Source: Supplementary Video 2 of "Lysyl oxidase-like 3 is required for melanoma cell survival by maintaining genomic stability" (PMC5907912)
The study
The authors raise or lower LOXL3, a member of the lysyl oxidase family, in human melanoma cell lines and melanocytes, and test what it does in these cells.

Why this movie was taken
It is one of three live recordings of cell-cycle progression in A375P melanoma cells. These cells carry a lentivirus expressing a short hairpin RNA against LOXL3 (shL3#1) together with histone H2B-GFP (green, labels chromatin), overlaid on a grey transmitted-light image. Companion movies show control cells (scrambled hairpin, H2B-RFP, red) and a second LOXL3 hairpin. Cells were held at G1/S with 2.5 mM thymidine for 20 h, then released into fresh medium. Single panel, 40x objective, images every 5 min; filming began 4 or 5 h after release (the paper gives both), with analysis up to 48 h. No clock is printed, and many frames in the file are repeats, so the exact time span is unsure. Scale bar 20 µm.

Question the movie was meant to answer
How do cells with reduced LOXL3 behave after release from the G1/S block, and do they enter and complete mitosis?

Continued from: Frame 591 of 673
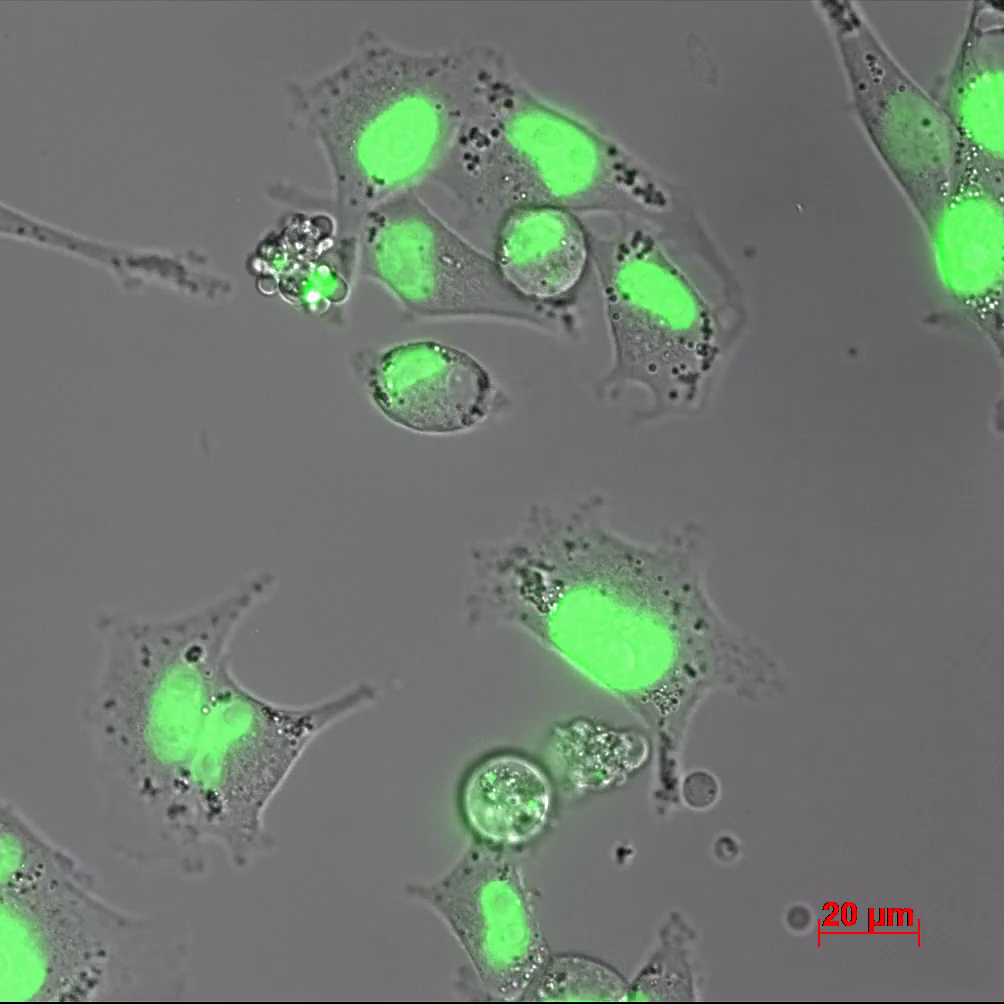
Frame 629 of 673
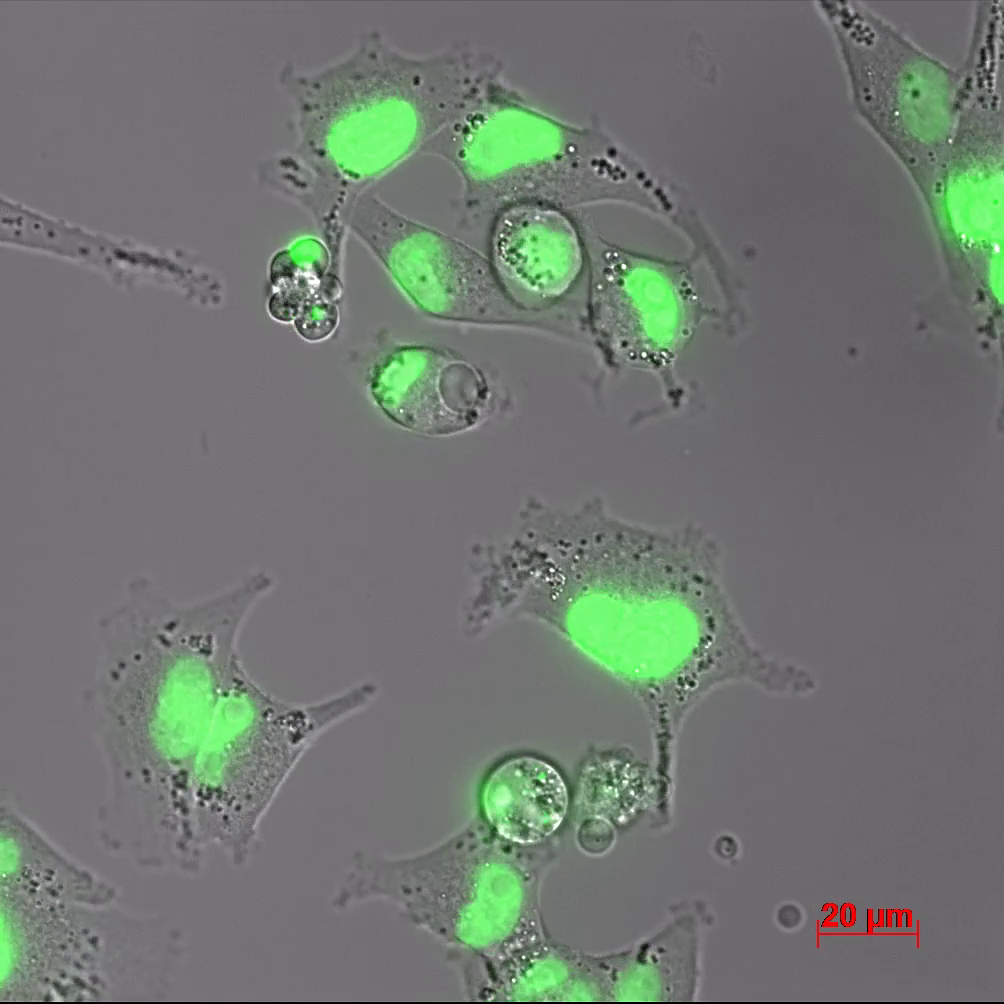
The LOXL3-knockdown cell at the bottom edge reaches metaphase. It slides into view with a compact H2B-GFP plate, which turns over several exposures before the cell moves partly below the edge. At least nine exposures pass with condensed chromatin, longer than in control divisions, so this is probably a third long hold. The separation itself is hidden, but two patchy, decondensing nuclei then appear where the cell had been, separate from the nucleus of a spread neighbour. The cell therefore left mitosis and probably divided; failed cytokinesis or partial overlap with another cell cannot be excluded.

In the blebbed upper cell, most H2B-GFP is soon enclosed in one rounded bleb, with a smaller fragment elsewhere, and the many small blebs give way to fewer, larger ones. This fits dense chromatin sorted into apoptotic bodies as the surface is remodelled. The swollen polygonal-cell daughter still holds scattered clumps, and the older corpse has little H2B-GFP left.

The lowest upper cell keeps its vacuole, now sharply outlined, beside a folded, off-centre nucleus. The vacuole probably helps push it aside, and persistent stress seems likelier than mitotic preparation. The second pair's round sister gathers vesicles over a broader, uncondensed nucleus, alive but still unspread. The central nucleus indents again without dividing.

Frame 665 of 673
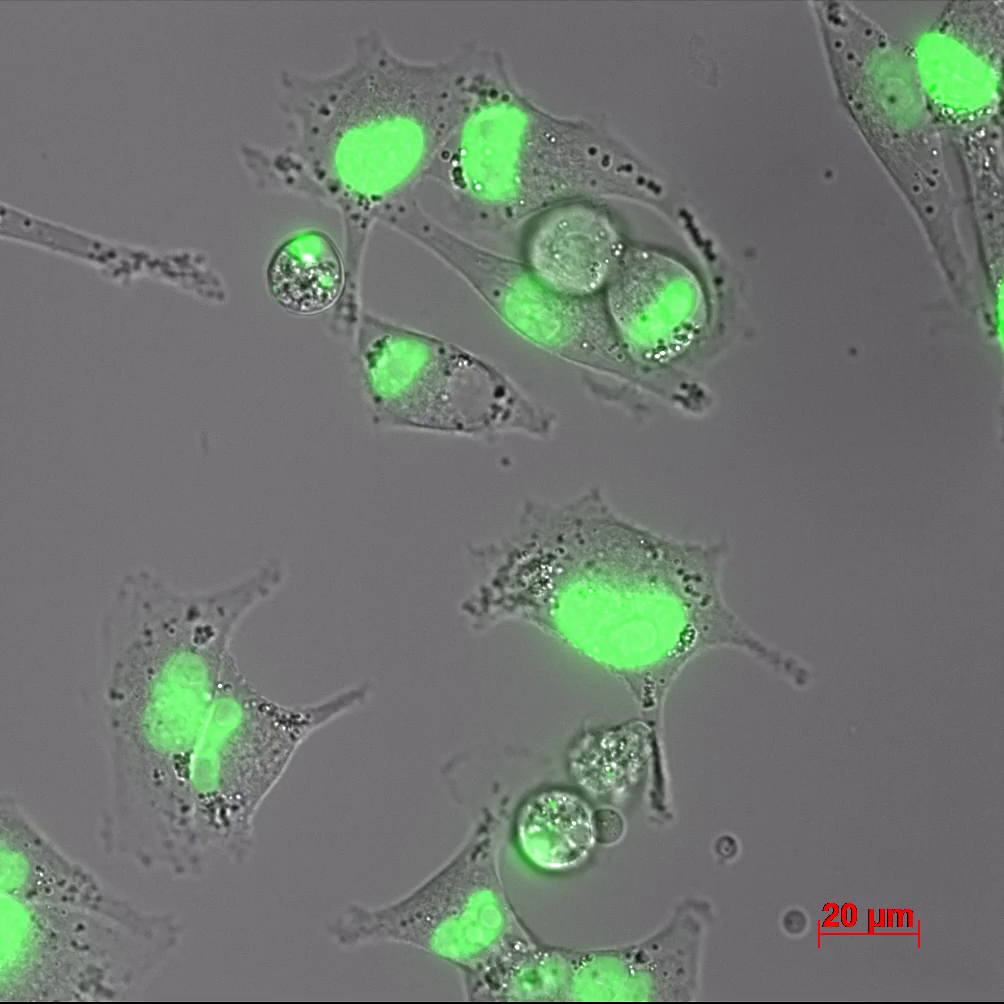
The LOXL3-knockdown cells move toward the end of the movie without a new mitosis, and the latest dying cell swells. Its separate blebs quickly merge into one smooth sphere with a vacuolated, granular interior, while most H2B-GFP stays in a dense cap. That corrects my packaging reading: the fragments were not sealed into lasting apoptotic bodies, and lost volume control, probably leading to secondary necrosis, fits better.

At the bottom edge, the nuclei that re-formed after the late mitosis lie beside their neighbour's, as expected on return to interphase. The vacuolated neighbour of the dying cell re-spreads and extends a tail, its nucleus broadening beside a fainter vacuole, so its contraction was reversible.

The right cell of the upper cluster draws in and rounds, but its H2B-GFP stays in a smooth, off-centre oval nucleus with nucleolus-like holes. An intact interphase nucleus makes this contraction rather than mitotic rounding. The second pair's round sister becomes smoother and its H2B-GFP fades, probably because it lifts out of focus.

Overall, these cells can enter and complete mitosis, yet some hold the plate far longer than control cells and several later die from interphase. That pattern fits a LOXL3 effect but cannot prove one from a few cells.

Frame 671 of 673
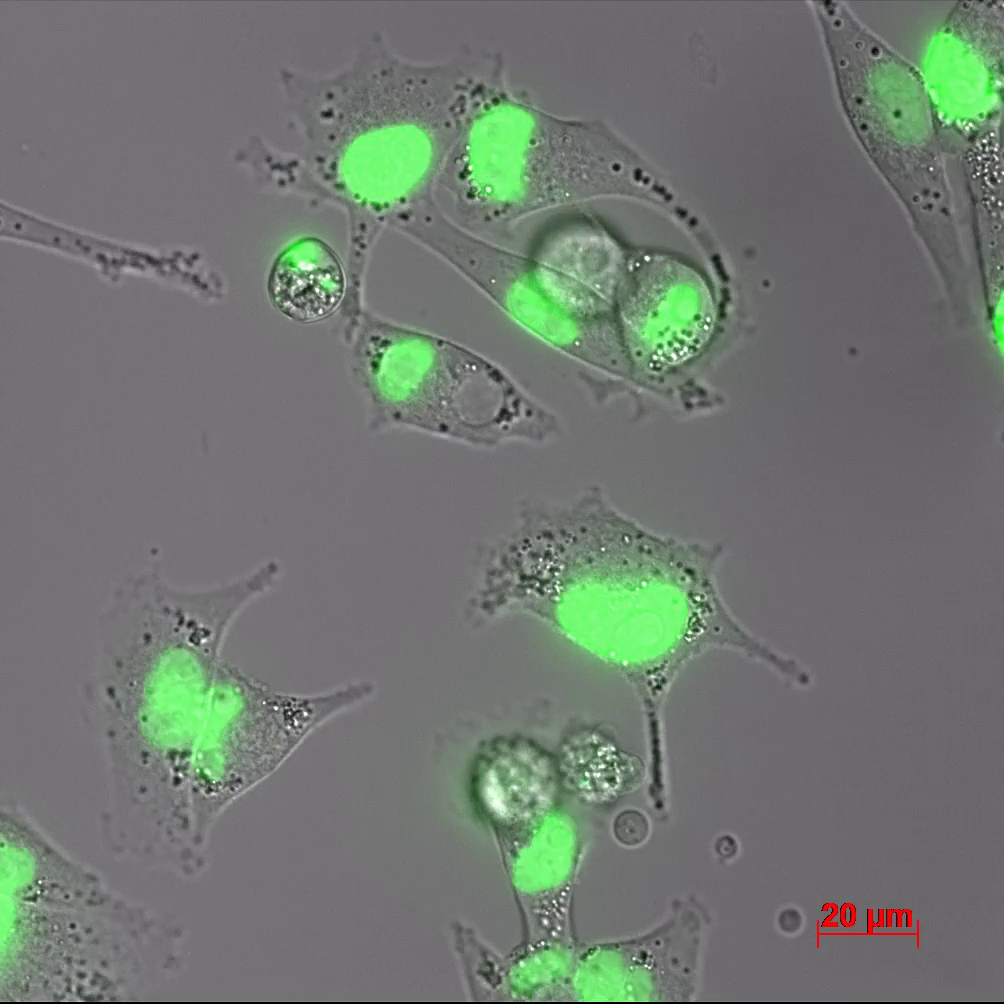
The LOXL3-knockdown cells end the movie in motility, with no new plate or anaphase. The cell from the bottom edge quickly gives up its leftward process and elongates toward the swollen corpse, and its single intact nucleus follows in steps. This fits actin-driven protrusion with myosin pulling the nucleus and rear forward. The cell appears to push under the corpse, which shifts and rises out of focus, so its blurred H2B-GFP need not mean further chromatin loss. Non-professional phagocytes can engulf dead neighbours, but no uptake is visible here. A small clear bleb lies beside the corpse.

In the upper cluster, the right rounded cell still has one oval, off-centre nucleus with nucleolus-like holes; vesicles crowding over it make the edge look irregular, but nothing suggests mitotic entry. The spread cell's edge now crosses the round sister's outline, supporting the idea that this sister has lifted above the layer. The neighbour's vacuole is sharply outlined again, so its earlier fading was probably focus. The latest dying cell keeps its H2B-GFP cap.

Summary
Thymidine washout lets replication resume, so cells held at G1/S can reach mitosis, where H2B-GFP reports chromatin condensation and segregation. The spindle checkpoint delays anaphase until kinetochores attach. Times are frame numbers. Repeated frames are evenly spaced, so durations can be compared as counts of exposures, but hours stay uncertain.

By frame 59, two upper LOXL3-knockdown cells had divided, each within two or three exposures of condensed chromatin. The polygonal cell divided by 115 after about 13, and the large lower-left cell by 155 after about 11; a bottom-edge cell also divided by 115. Daughters mostly re-adhered and rebuilt interphase nuclei. The two daughters of the large flat upper cell divided again by 287 and 329, about 100 and 115 exposures after their birth. A bottom-edge cell entered mitosis by 591, held a plate, and left mitosis by 629, probably dividing out of view.

Four cells died visibly from interphase: a lower bright cell by 115, the small granular cell by 257, the polygonal cell's daughter by 513, and a granddaughter of the large flat upper cell by 559. Blebbing and chromatin compaction suggest apoptosis; swelling in three suggests secondary necrosis. The survivors mostly moved, contracted and re-spread.

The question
Cells with reduced LOXL3 can enter and complete mitosis: this field shows five first-round divisions, two second-round divisions and one probable late division. Chromatin separated without obvious bridges, although abscission was not established.

Not all progressed normally. Ten control divisions took two to four exposures from condensed chromatin to separation. Two knockdown cells took about 11 and 13, and a third at least nine, while the others took two to five. One cell with the second hairpin took about 17, and another four or five, so both hairpins show occasional long holds. The control field filled from roughly 13 to 31 nuclei, with bursts of second and later third divisions and no blebbing death noticed; the second-hairpin field had many blebbing deaths and did not fill. These are single fields, with a different reporter in the control.

The pattern agrees with published work in which LOXL3 silencing in melanoma cells caused double-strand breaks, aberrant mitosis, G2/M accumulation and apoptosis [PMC6678131]. The movie itself reports neither DNA damage nor LOXL3 level, and the deaths here came from interphase, not during a plate. Rescue with hairpin-resistant LOXL3 and many more cells would be needed to assign cause.

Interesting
The lower-left daughter's two-lobed nucleus takes shape as its chromatin decondenses, by about frame 187, and lasts to the end, after its mother's long plate hold. The polygonal cell, the other clear long holder, had a daughter that later died. Mis-segregation, faulty nuclear reassembly or pressure from a vacuole could explain the shape, which outlasts the vacuole. The shape is certain, the cause is not. Faster confocal imaging, lamin and γH2AX staining, and DNA content would help separate these.

The central and upper bright cells stay in interphase throughout. The central nucleus covers about 1.6 times more area at the end, most of the gain coming by frame 257. It may be arrested, may have left mitosis undivided before filming, or may suffer from high reporter load; flattening could also enlarge it. The control field also has one very large undivided nucleus, so this need not come from LOXL3 loss. FUCCI, DNA content and reporter-only cells could test this.

The second pair's late sister stays round for the remaining 140 or so exposures, while its sister spreads. A round control cell, probably a late daughter, also lingered before settling after some 50 exposures, so slow re-adhesion alone is not special; failure to spread at all may be. Unequal adhesion or post-mitotic stress could explain it. Paxillin imaging, a caspase reporter and different matrix coatings could test it.

